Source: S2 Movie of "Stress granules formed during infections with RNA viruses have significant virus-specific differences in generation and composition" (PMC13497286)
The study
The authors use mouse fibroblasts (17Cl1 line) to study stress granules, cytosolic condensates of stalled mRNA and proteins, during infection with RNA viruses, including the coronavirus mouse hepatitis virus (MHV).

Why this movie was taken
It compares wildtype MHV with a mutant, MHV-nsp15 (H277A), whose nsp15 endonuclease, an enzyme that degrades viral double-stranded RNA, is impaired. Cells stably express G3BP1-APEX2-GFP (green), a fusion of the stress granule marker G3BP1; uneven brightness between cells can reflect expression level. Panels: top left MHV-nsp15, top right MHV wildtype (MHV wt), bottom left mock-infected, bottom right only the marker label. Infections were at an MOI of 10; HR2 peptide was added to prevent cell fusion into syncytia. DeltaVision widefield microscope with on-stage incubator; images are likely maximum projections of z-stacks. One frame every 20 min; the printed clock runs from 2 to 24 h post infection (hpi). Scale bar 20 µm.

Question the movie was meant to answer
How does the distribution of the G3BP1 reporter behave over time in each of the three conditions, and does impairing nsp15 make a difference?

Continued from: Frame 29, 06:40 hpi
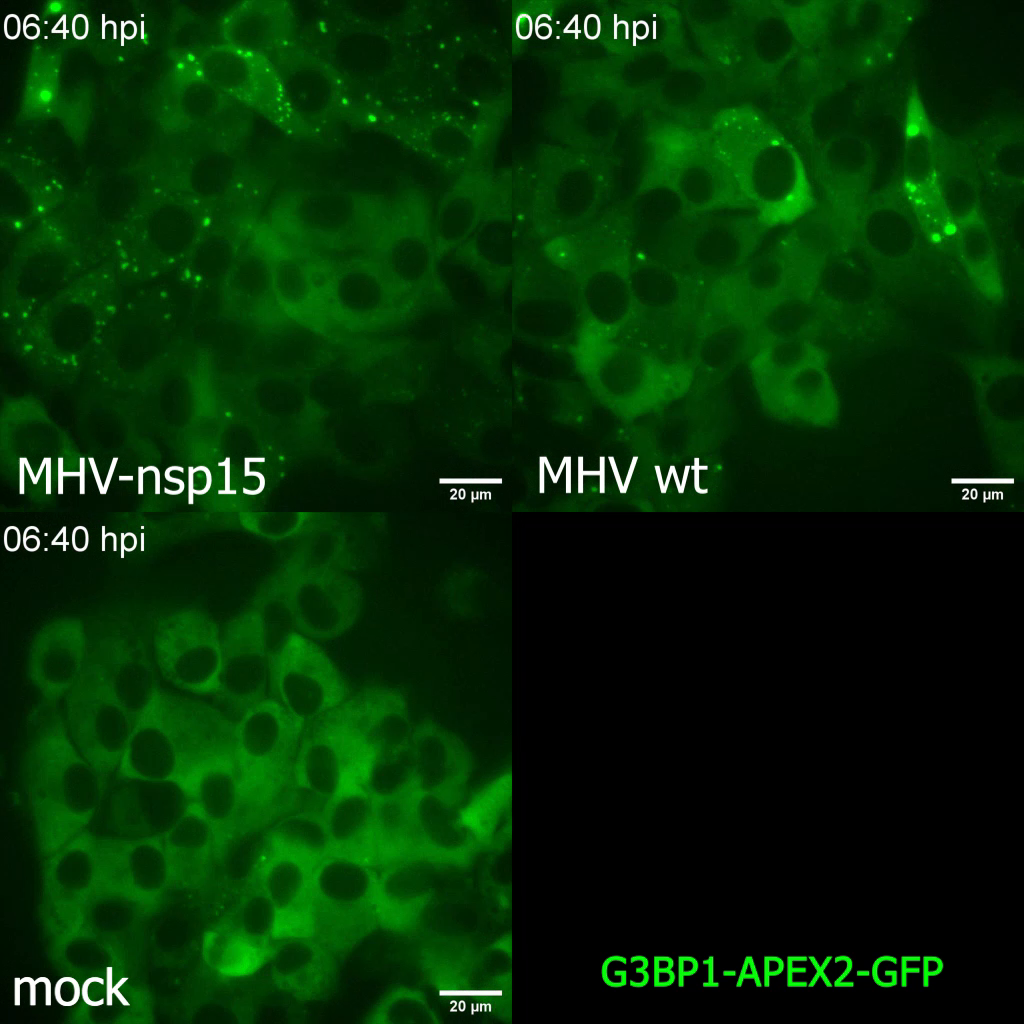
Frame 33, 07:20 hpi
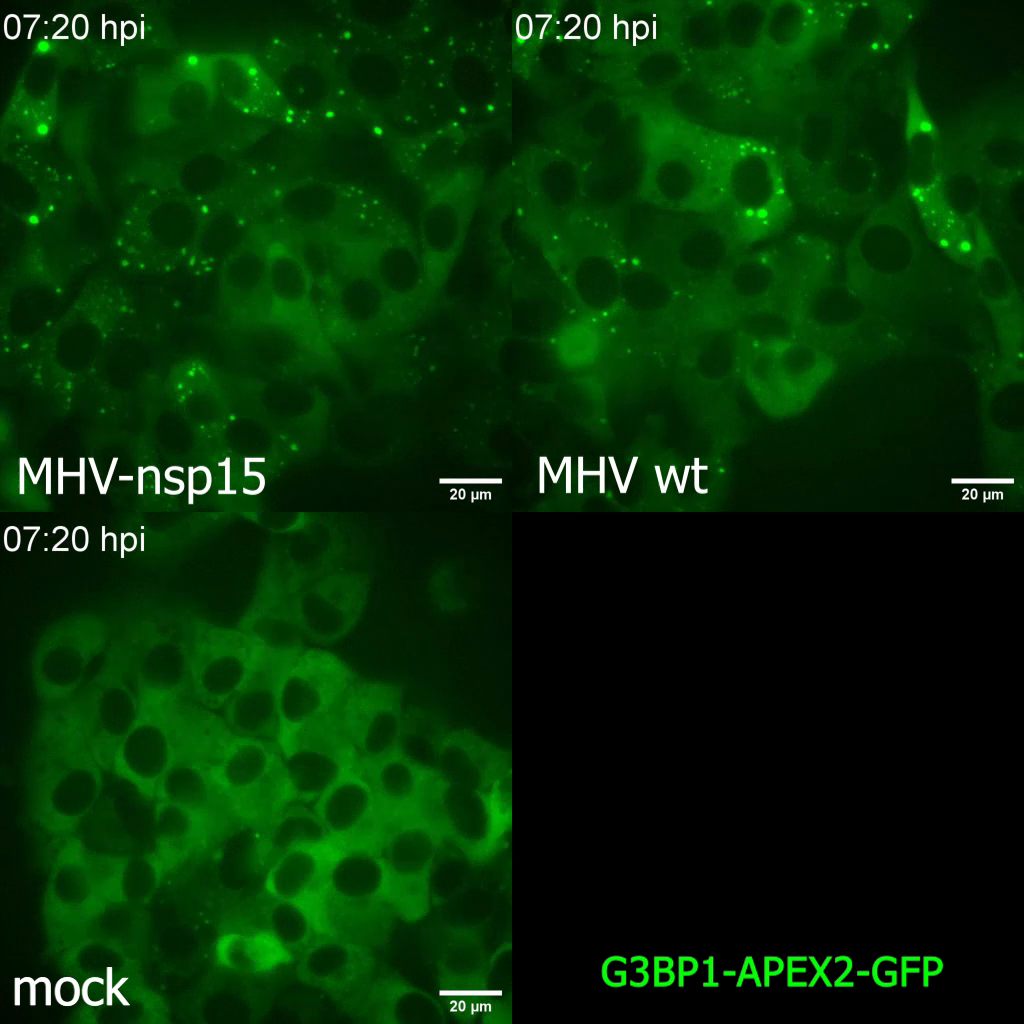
Stress granule assembly is now recruiting MHV-nsp15 cells that had held out, so the late cells were probably delayed rather than unable to respond. The central group, still diffuse at 06:40, has gained fine puncta in at least one cell by 07:20, and a cell lower down now clusters bright foci near its nucleus. Earlier responders are changing in different ways. Some strongly expressing ones carry fewer, larger bodies, consistent with fusion or growth of large granules at the expense of small ones. The very first MHV-nsp15 responder goes the other way: the coarse foci around its nucleus have given way to fine puncta on one side, so its response may already be weakening while others begin.

Wildtype infection is catching up somewhat. In the second strongly expressing cell, one-sided fine puncta have coarsened into larger foci around the nucleus, and several dim cells now hold foci. A working nsp15 thus seems to limit or delay the response rather than abolish it, and the contrast I called stronger at 06:40 has narrowed. Another bright wildtype-infected cell has rounded into a blurred mass, perhaps dividing or detaching. Mock cells keep moving with G3BP1 diffuse, so crowding and imaging alone do not trigger granules.

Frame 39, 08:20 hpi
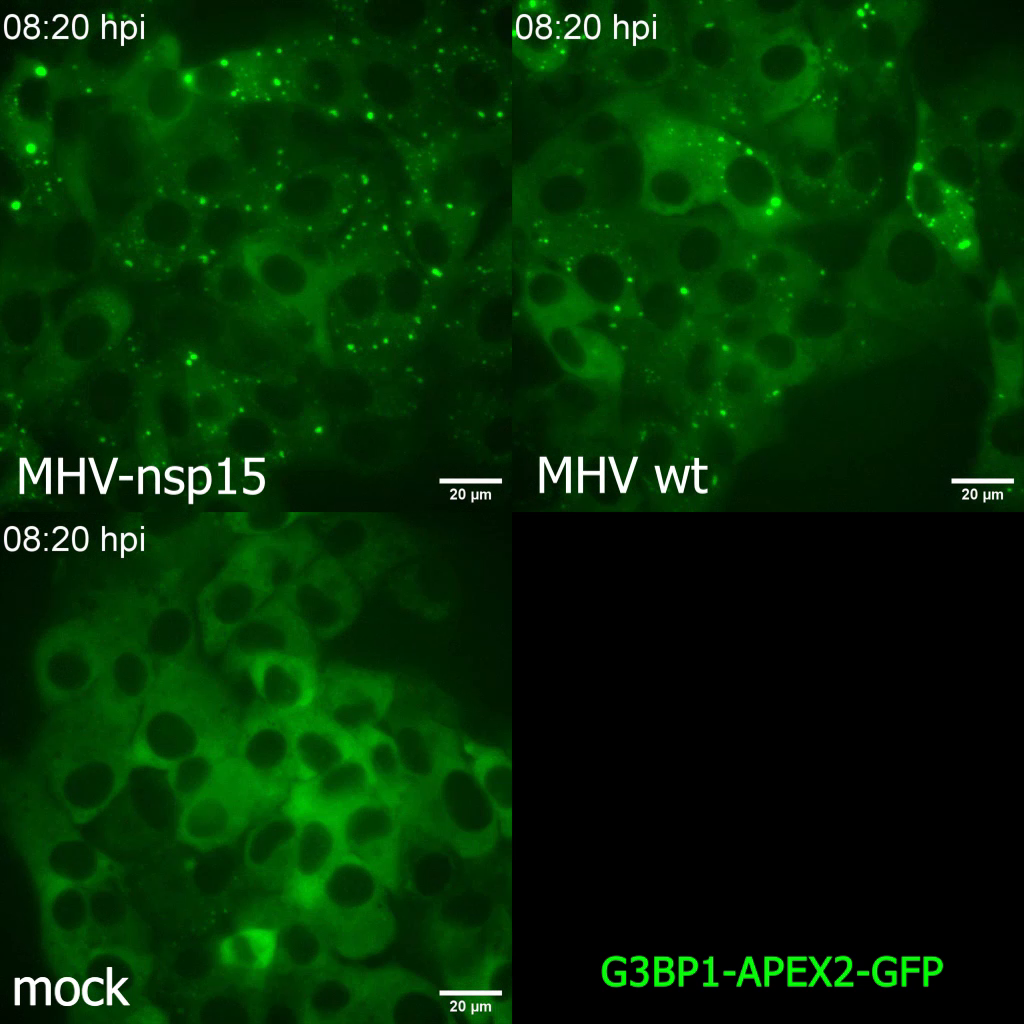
Stress granules have now formed across most of the MHV-nsp15 population, including most of the central group that held out. Two neighbouring cells there, nearly clear at 07:20, are ringed by distinct foci by 08:00 and keep them at 08:20, so they were delayed, not resistant. One brighter cell between them still keeps G3BP1 diffuse. The first MHV-nsp15 responder, by contrast, has lost nearly all its foci and turned smooth. Its nucleus stays well defined throughout, so this is probably disassembly rather than a focus shift, about three hours after its puncta appeared. The population therefore responds out of step, with some cells finishing while others start.

Wildtype infection is also still climbing, as more dim cells hold bright foci. The second strong responder is coarsening: two bodies beside its nucleus have enlarged to about 3 µm, while smaller foci persist on the other side and much G3BP1 stays diffuse. The first responder keeps several foci, its body at the nuclear pole now smaller.

The rounded wildtype-infected cell has respread, and two similarly bright, smooth cells now lie there, so division is likelier than detachment. Mock cells rearrange without forming granules.

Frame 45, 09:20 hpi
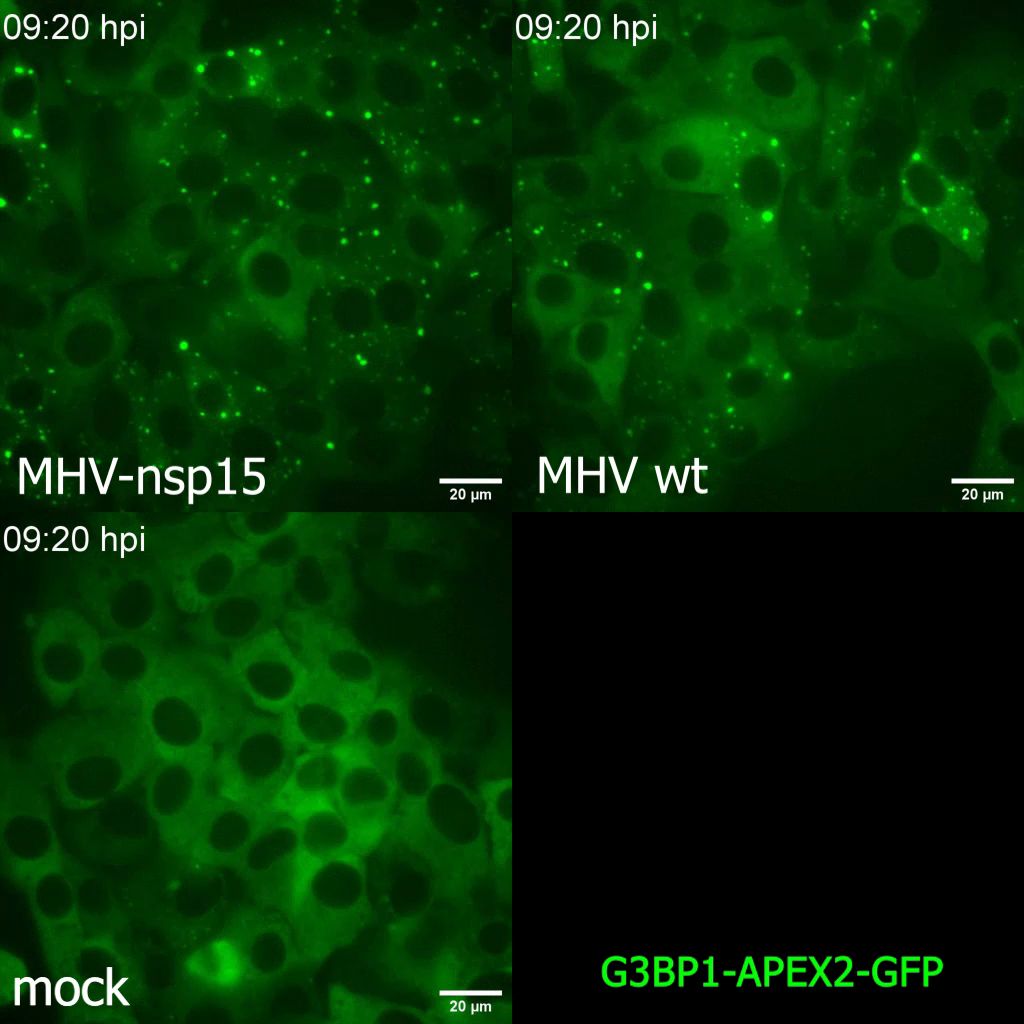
The stress granule response has settled into a maintained state at the population level rather than a steady climb. Most MHV-nsp15 cells keep foci in dim cytosol throughout this hour, and a few more gather around nuclei low in the group. Single cells are less constant: the second early MHV-nsp15 responder, neighbour of the first, loses most of its perinuclear foci by 09:20, and the two late-responding neighbours have sparser rings. Individual responses probably last a few hours, so the steady total reflects new cells replacing those that finish. The bright cell between the early and late responders remains diffuse: high reporter expression alone does not tip it, and it may carry little viral RNA or escape sensing.

Among wildtype-infected cells, the second strong responder's adjoining bodies beside the nucleus give way to one large round body at 09:00, which favours fusion there, although much G3BP1 stays soluble and smaller foci remain. The first responder still holds several foci. Dim cells keep scattered foci without a clear net gain, and several brighter ones remain smooth, leaving the response patchier than in MHV-nsp15. Mock cells migrate with G3BP1 diffuse.

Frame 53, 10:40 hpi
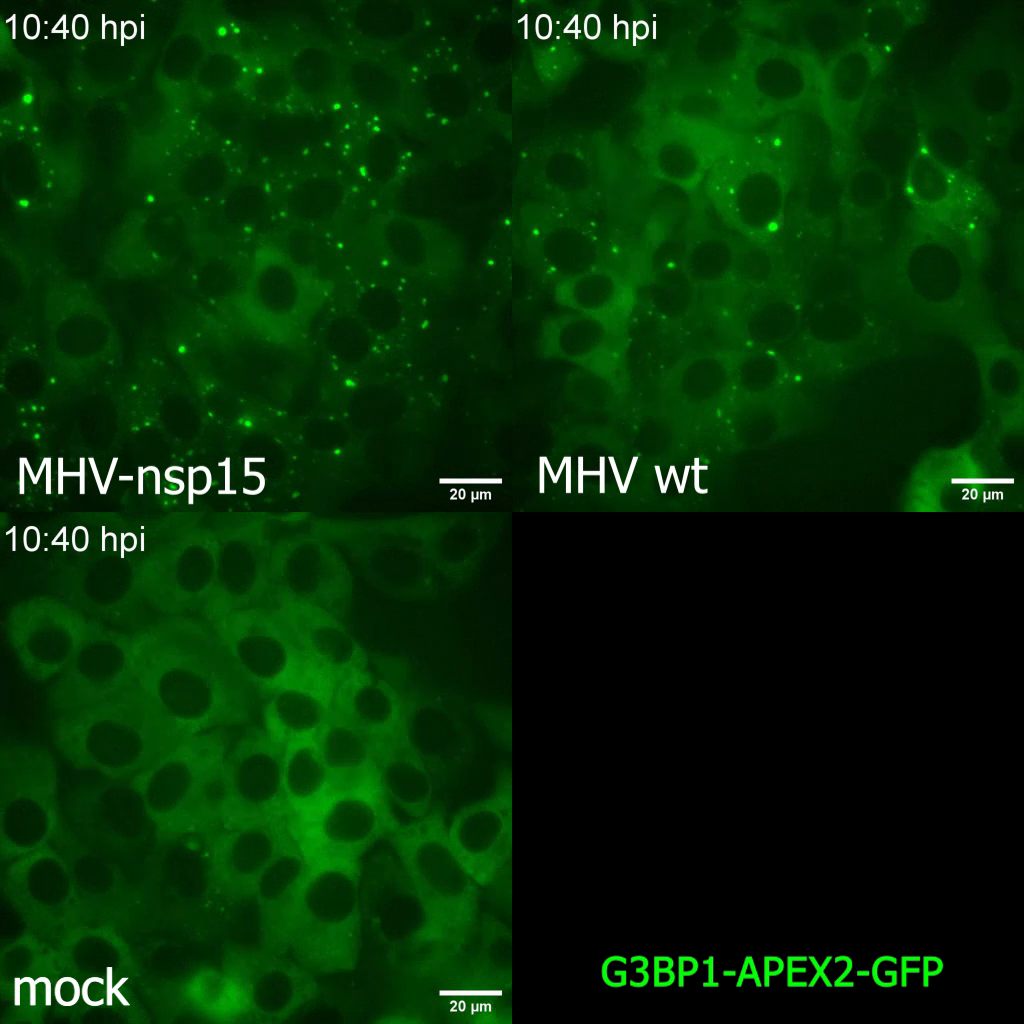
The two infections begin to part: conspicuous foci in the wildtype-infected field fall to about half over these 80 min, while the MHV-nsp15 field loses only a small share. MHV-nsp15 foci stay numerous and bright in dim cytosol, so the signal stalling initiation probably persists in most of these cells. It has not persisted in all: the two earliest responders are now largely smooth. The bright cell that never responded also keeps its G3BP1 diffuse.

In wildtype infection, many dim cells show fewer and weaker foci, and the first responder's are fewer and fainter. The second responder lags behind: its large body beside the nucleus is still about 3 µm across, and a second bright body sits on the other side while the fine foci between them thin out. This favours partial disassembly that clears small granules first, with G3BP1 returning to the soluble pool. Working nsp15 could limit the double-stranded RNA that keeps PKR active, or feedback could dephosphorylate eIF2α; neither is measured here. A bright cell without distinct foci has also crawled in at the edge of the gap.

Mock cells keep migrating with G3BP1 diffuse; only the familiar weak specks remain.

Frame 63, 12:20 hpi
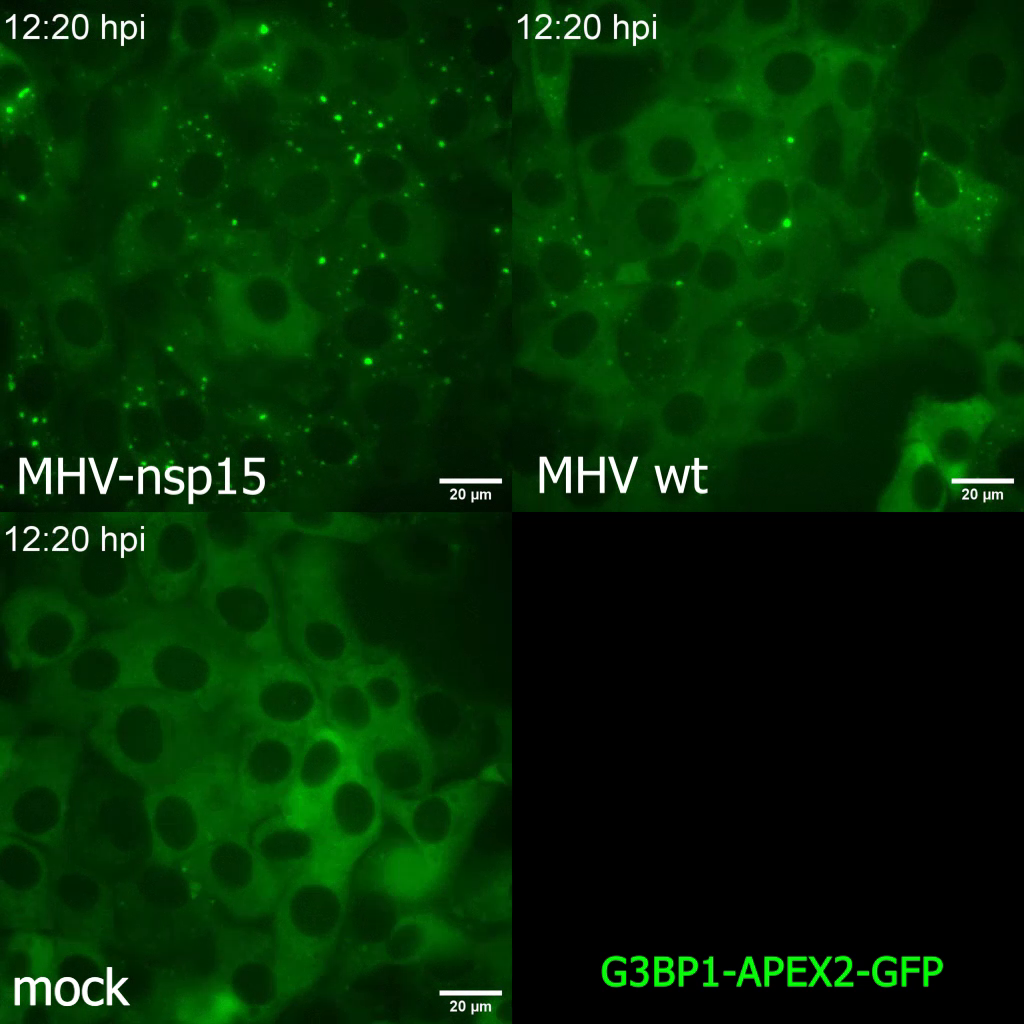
The two infections are diverging further: MHV-nsp15 cells hold on to their stress granules while most wildtype-infected cells release G3BP1 back into the cytosol. Over these 100 min, dim wildtype-infected cells near the gap lose most of their remaining foci and turn smooth. Foci persist mainly in a few cells at the far side, in the first strong responder as small dots, and beside the second responder's nucleus. The decline is gradual over successive frames, so it fits disassembly better than a momentary focus shift, probably as initiation resumes.

MHV-nsp15 cells keep bright foci around many nuclei, but fine puncta are sparser and the larger bodies stand out. This could be coarsening or slow partial loss, so their response is sustained but not unchanged. The same bright cell remains diffuse.

Mock cells still form no granules. One bright cell has become a smooth, blurred mass with no visible nucleus, perhaps rounding for division.

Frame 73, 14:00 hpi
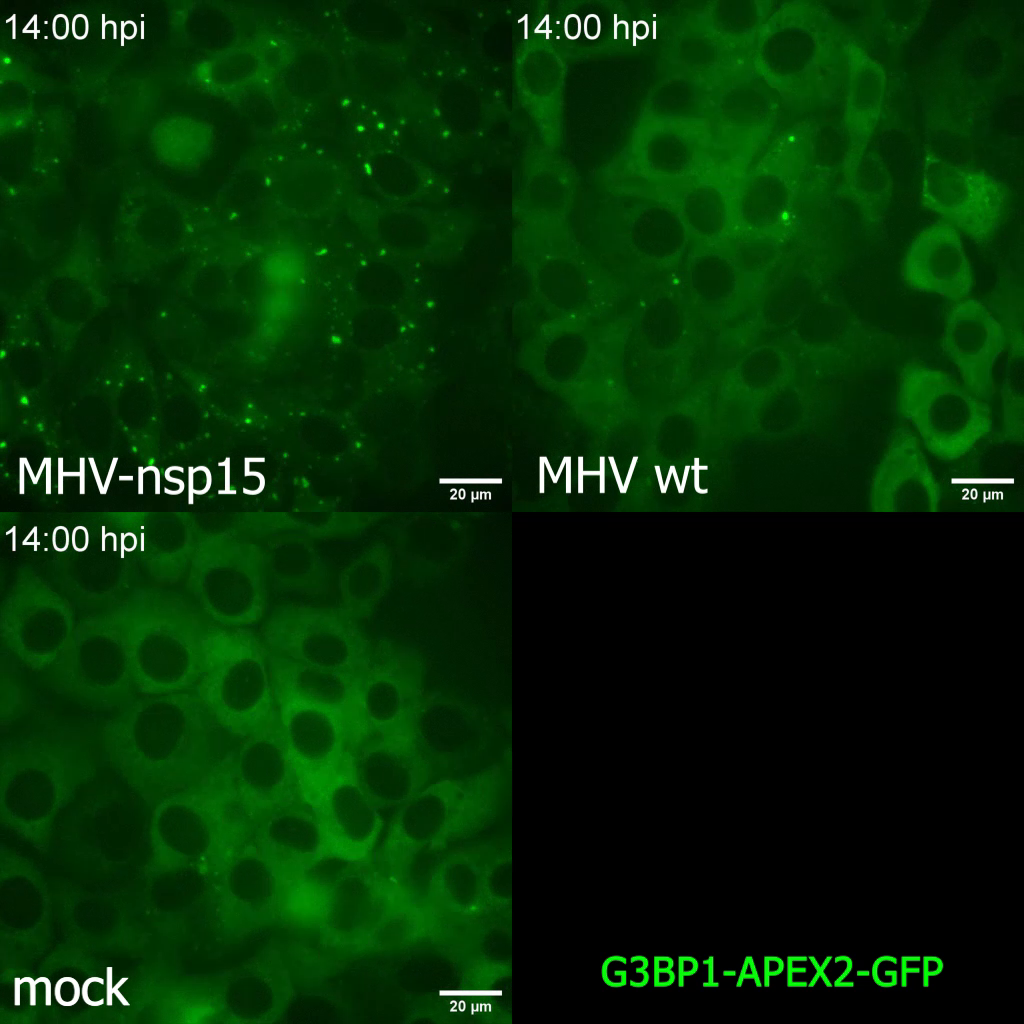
More lasting stress granules still set the MHV-nsp15 population apart: bright foci persist in dim cytosol around many nuclei at 14:00, though only about half as many as at 09:20, while wildtype-infected cells return still more G3BP1 to the soluble pool. The dim wildtype-infected cells on the far side lose most remaining foci, and the first strong responder's become faint and fine. The second responder keeps its compact body beside the nucleus, so disassembly is uneven.

A smooth wildtype-infected cell at the gap margin contracts by 13:00, becomes a sphere at 13:20 and yields two small cells by 13:40, which spread with clear nuclei. It has almost certainly divided, so this cell is either uninfected or not arrested by infection.

The MHV-nsp15 cell that stayed diffuse rounds at 13:40 and forms two bright lobes at 14:00, so it is probably dividing. A different fate meets a granule-bearing cell higher in that group. At 12:40 its nucleus is ringed by some twenty foci; by 13:00 it has collapsed into a ragged bright mass that leaves a dark space around it, and it stays compact for the next hour. Death or detachment is likelier than division, so holding granules does not guarantee survival. Mock cells remain granule-free.

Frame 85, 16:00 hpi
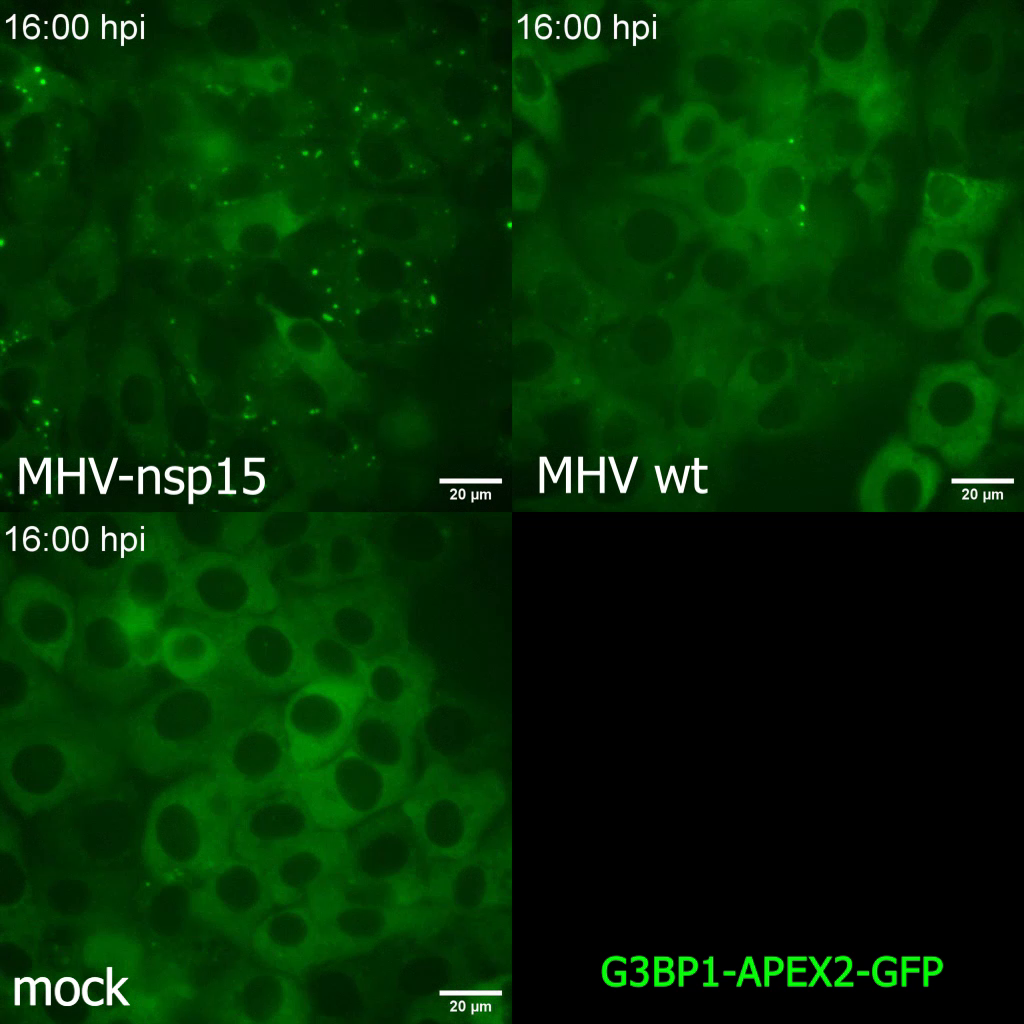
Stress granules hold on in the MHV-nsp15 population, at about the same total as two hours earlier, while wildtype-infected cells have returned nearly all G3BP1 to the soluble pool. Bright foci still surround nuclei on one side of the MHV-nsp15 group, yet fine puncta are sparser among its lower cells, probably because assembly there no longer fully replaces what dissolves. In wildtype infection, the second responder's body beside the nucleus has shrunk to roughly half its width at 10:40, with a smaller dot below it and another small body across the nucleus; the first responder keeps only faint fine puncta. The slow, graded shrinkage fits loss of material to the cytosol rather than a sudden break-up.

The MHV-nsp15 cell that never formed granules did divide: two joined daughters appear by 14:40, then separate and spread with G3BP1 smooth. It probably escaped infection or carries little viral RNA. A mock cell rounds by 15:00 and splits by 15:40, also without granules. Against that pace, the MHV-nsp15 cell that collapsed with its granules, still a rounded and increasingly blurred mass after three hours without resolved daughters, looks like death or detachment.

